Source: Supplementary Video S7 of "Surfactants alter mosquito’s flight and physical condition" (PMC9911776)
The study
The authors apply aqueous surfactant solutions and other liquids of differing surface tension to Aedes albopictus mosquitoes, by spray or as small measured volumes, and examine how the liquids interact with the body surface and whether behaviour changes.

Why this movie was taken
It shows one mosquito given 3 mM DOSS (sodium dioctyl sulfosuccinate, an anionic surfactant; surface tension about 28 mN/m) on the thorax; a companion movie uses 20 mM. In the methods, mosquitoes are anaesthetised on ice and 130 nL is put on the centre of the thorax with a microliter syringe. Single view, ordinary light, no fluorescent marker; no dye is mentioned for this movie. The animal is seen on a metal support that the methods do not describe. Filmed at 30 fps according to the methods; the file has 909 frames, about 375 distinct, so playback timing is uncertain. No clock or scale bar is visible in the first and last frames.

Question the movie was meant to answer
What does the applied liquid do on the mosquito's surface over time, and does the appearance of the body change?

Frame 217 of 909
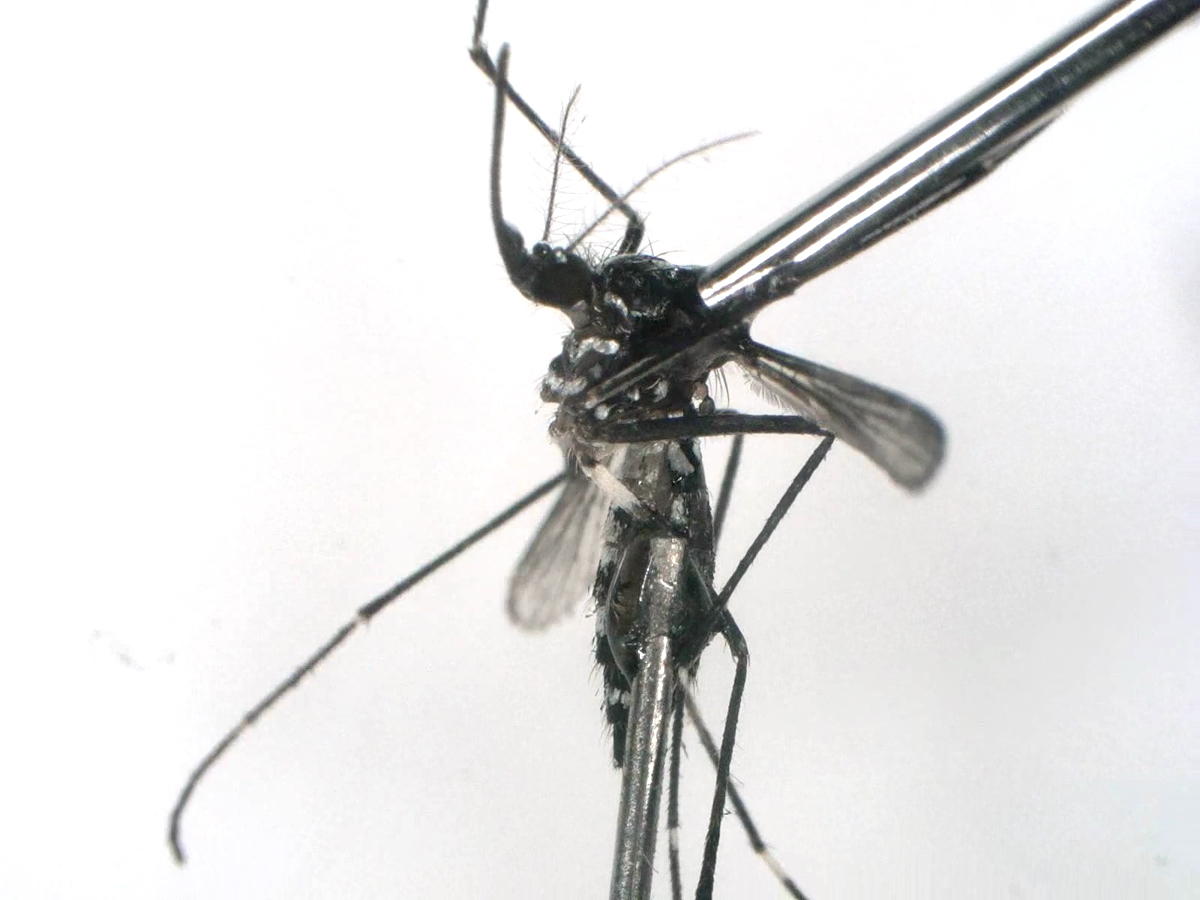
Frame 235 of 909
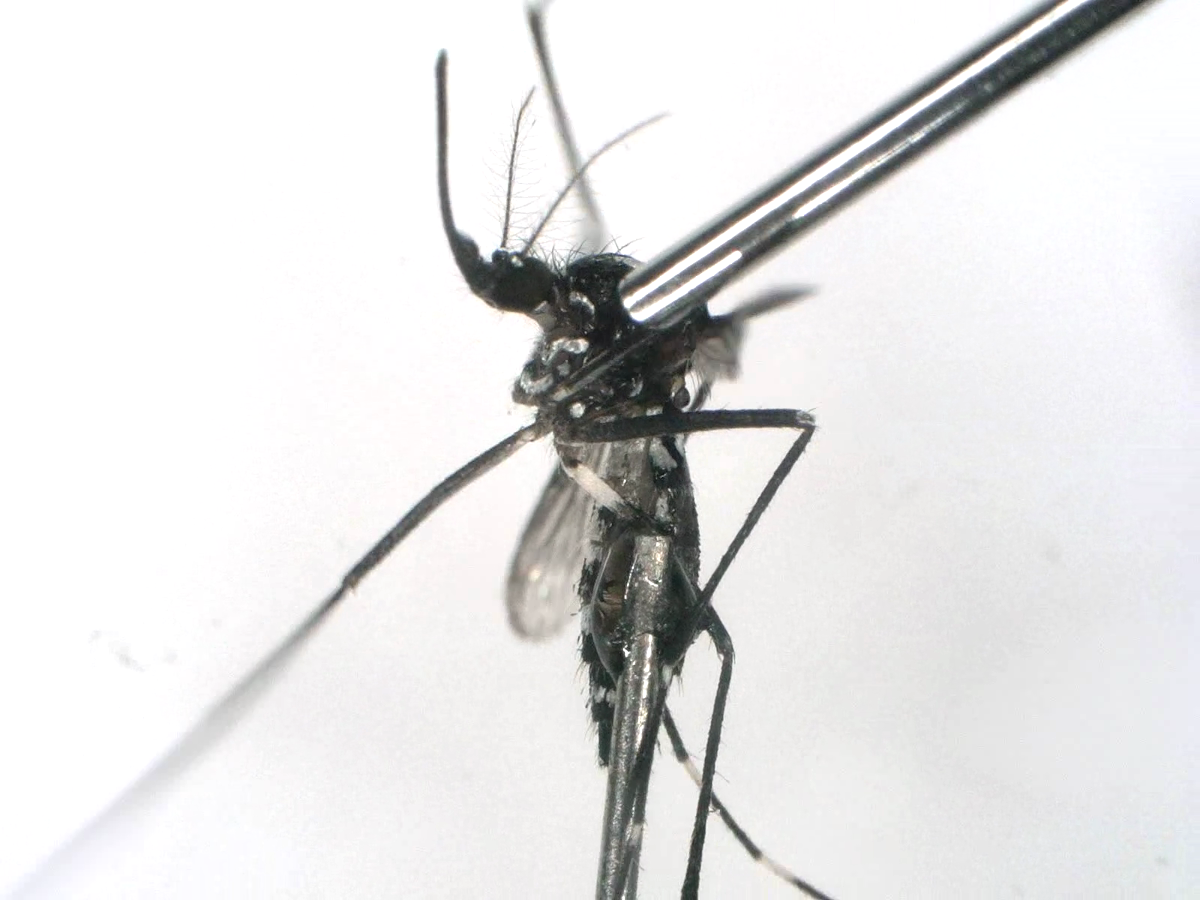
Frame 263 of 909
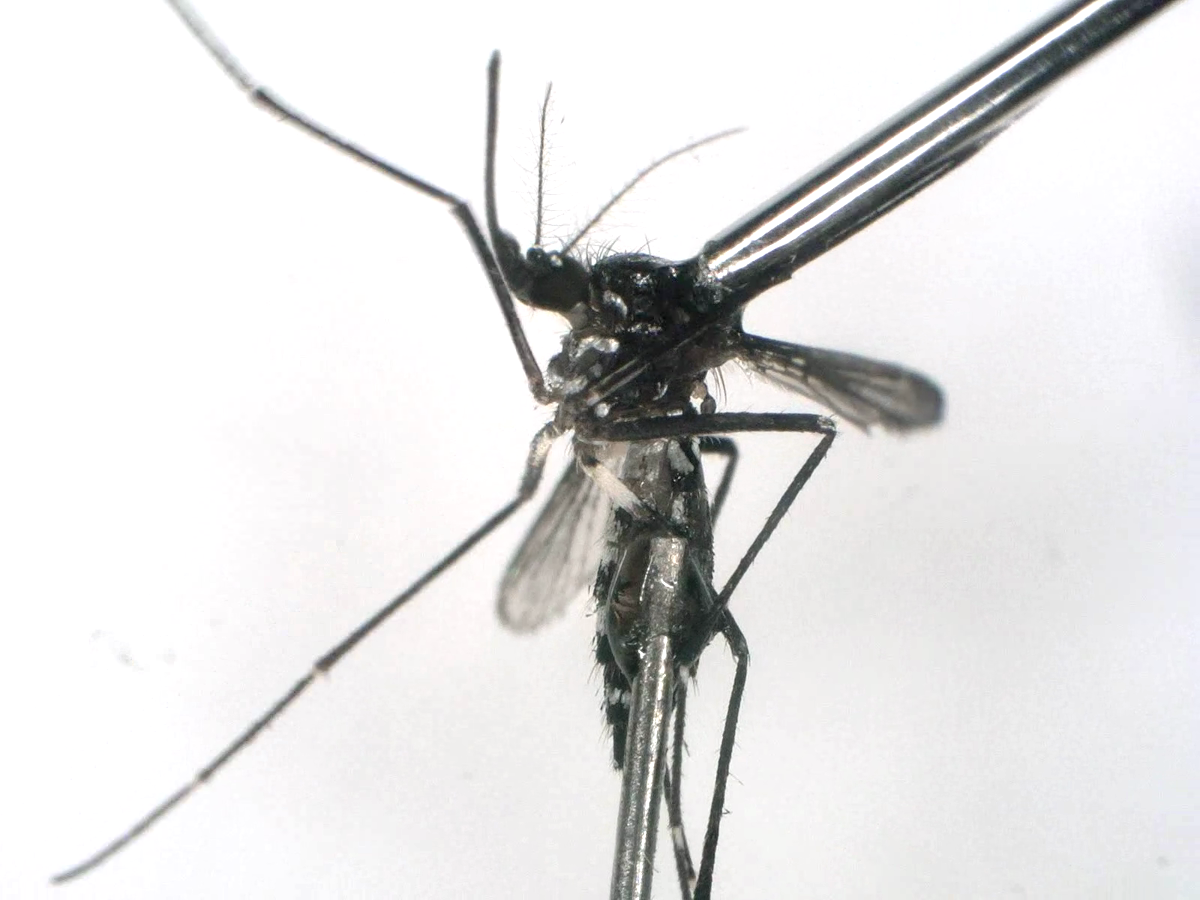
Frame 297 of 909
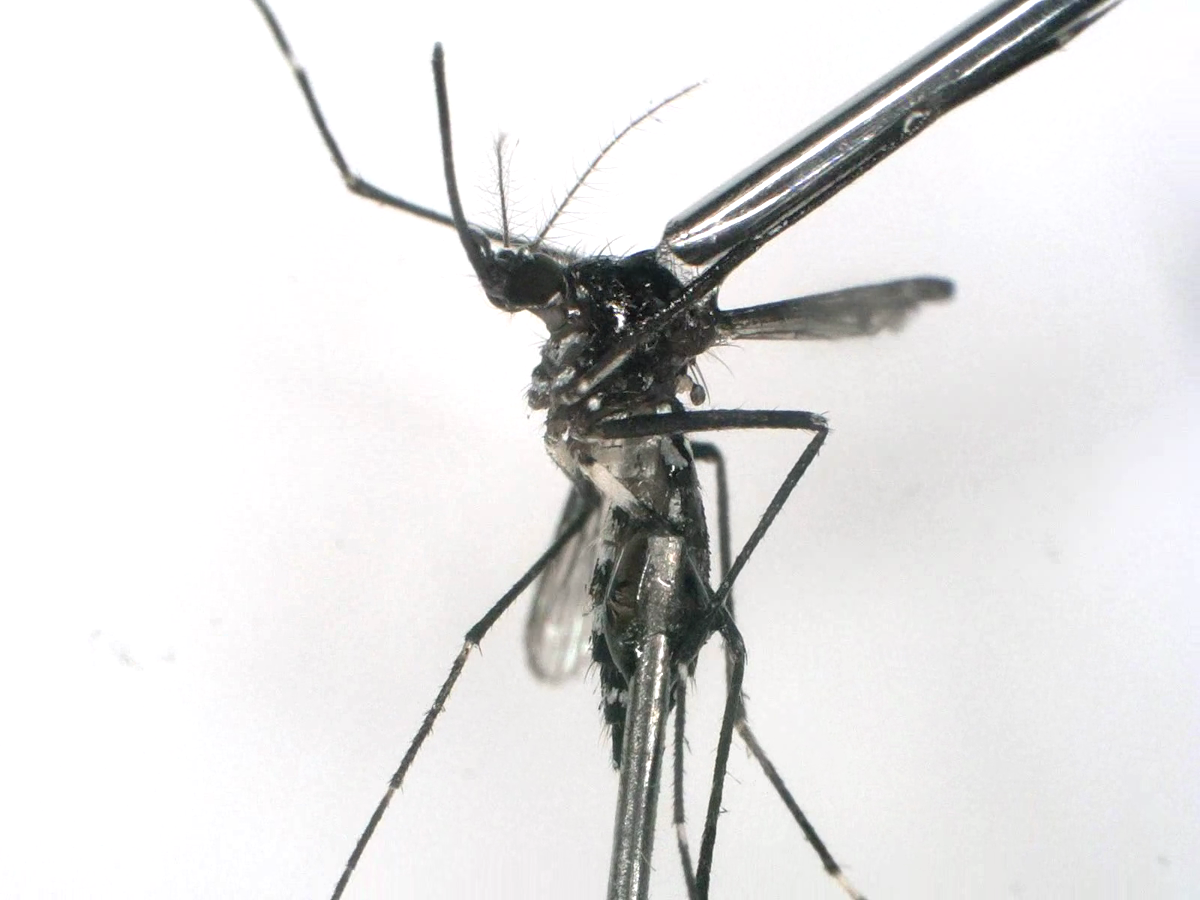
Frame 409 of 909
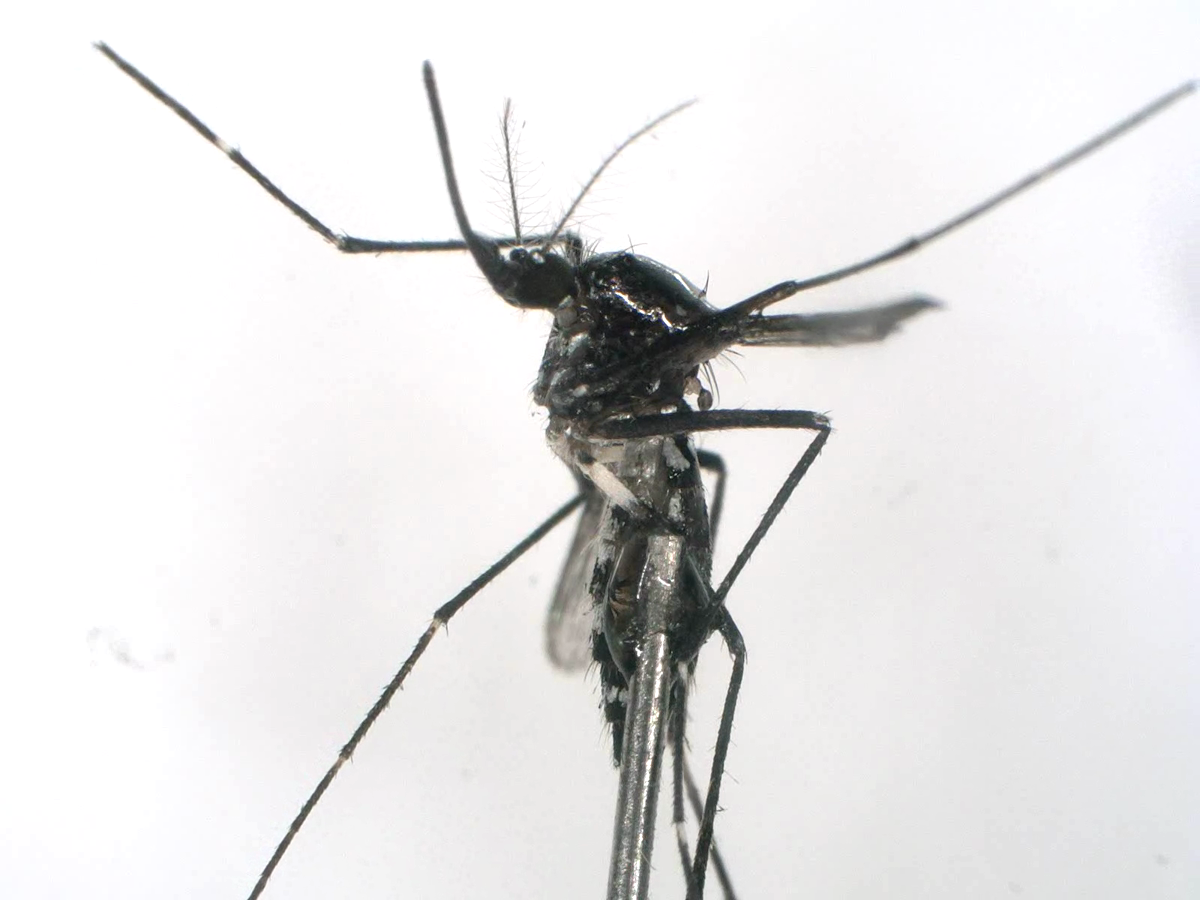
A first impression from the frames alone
Fan-like wingbeat bursts stop around the start of wetting, while legs keep moving to the end. Seen: earlier notes record both wings blurring into fans before dosing and at needle contact, the last at about frame 169, and only isolated wing excursions after that. Leg bouts continue (about frames 460, 562, 621-625, 792, 869). Loss of flutter with leg drive preserved suggests a local effect on the wings or hinge rather than general paralysis. Inference: a liquid load or wet folding of the membrane, flooding of the hinge, or an effect on thoracic flight muscle through the nearby spiracles. The needle stimulus also ended near frame 320, and several needle contacts after frame 169 brought no fan, so loss of stimulus explains the change only in part. Fatigue and habituation remain possible.

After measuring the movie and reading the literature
Wingbeats stop during wetting; legs keep moving
In one mosquito given a surfactant drop on the thorax, brief wingbeats ended during dosing while the legs kept kicking; this fits, but does not itself prove, the wing-wetting effect the authors measured directly by wetting one wing of flying mosquitoes.

No water-drop or dry-needle control exists for a thorax dose, so this movie cannot show why the wings stop. What it shows is an order of events in one animal.

A mosquito on a metal support struggles when a needle touches its thorax, and the struggle includes brief wingbeats that blur the wing into a fan. A sharpness measure, checked by eye, finds five bouts: frame 27 (before the needle appears), 97-101, 133-141, 145-147 and 167-169. All five fall by frame 169. None is found in 75 sampled frames while the needle remains (171-319), or in 295 afterwards. Where the wing left the measured area I read the frames by eye and saw only single excursions. Leg bouts continue to about frame 867. The observation is confirmed.

The timing narrows its interpretation. Liquid bridges needle and scutum by about 141-151, yet a fan follows at 167-169, so first wetting of the thorax does not stop flutter. The near wing then narrows, but only from about 197; its visible area is unchanged at 171-195 and later falls from about 15,000 to 11,000 and then about 2,000 pixels, partly by rotation. Fans thus ended shortly before visible narrowing. Wetting of the hinge could come first, but an equally long quiet gap (103-131) occurred before dosing. If the five bouts were spread evenly over the first 319 frames, all would fall by 169 about 4% of the time. The far wing also stops, although it stays spread.

The 20 mM companion is similar in part: early blur, then a clumped near wing while legs thrash on, but its far wing blurs twice more.

The source paper has the better test. In Fig. 2b-d, 3 mM DOSS on the left wing of tethered flyers stopped that wing or both, and water did not. The authors name wing wetting and possibly wing sensilla. Their flyers had no legs, so preserved leg movement is a small addition, and an expected one, because their 'knocked down' class still moves its legs. At 3 mM all animals fly, walk or stand after 60 min, and dye entered one of ten, so lasting harm through the spiracles is unlikely.

I put wetting of the near wing and its base at about 0.5 as the main cause and habituation or a voluntary stop at about 0.3. The observation is real but ordinary: a qualitative example of an effect that the paper measures with a control elsewhere.

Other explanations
(1) Habituation, fatigue or a voluntary stop of struggling: for, bouts were brief, one came before the needle, fans ended before the wing narrowed, chance about 0.04 only, no dry-needle control; against, legs stayed active and needle contact to about 319 drew no fan. About 0.3. (2) Flooding of hinge, halteres or wing sensilla shutting flight down: would explain the far wing; the paper raises wing sensilla; untested. About 0.1. (3) Loss of stimulus when the needle left: explains silence after 319, not 171-319. About 0.05 alone. (4) Flight muscle affected through thoracic spiracles: weak at 3 mM, dye in 1 of 10 and all animals functional at 60 min. About 0.03. (5) Missed fans: every second frame measured, most handling frames also seen; about 0.02.

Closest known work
Nearest, opened: PMC9911776 (the source): same species and 3 mM DOSS, wingbeat loss measured with a water control; differs in dosing the wing of legless tethered flyers rather than the thorax. Left as new: only the order of events in one thorax-dosed animal with legs intact. PMC7468126 (opened at passages): wetting liquids on tarsi pull the legs and trigger escape. PMC10914761 (opened at passages): L-PDMS or ethanol on tarsi lowers bar-tracking accuracy, time flying similar. PMC13116333 and PMC10656025: abstract openings only (termite wing anti-wetting structures; surfactants as insecticide adjuvants).

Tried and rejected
Two first measures (semi-transparent area; gradient against a fixed background) were contaminated by needle shading and falsely flagged 277-315; a per-frame background fit fixed most of this. Plain frame difference did not separate wings from legs or handling. Rejected: that first wetting of the thorax stops flutter, since a fan follows at 167-169. Also withdrawn: my earlier wording that fans stop as the blade narrows, since they end before it. Literature searches found no closer result.

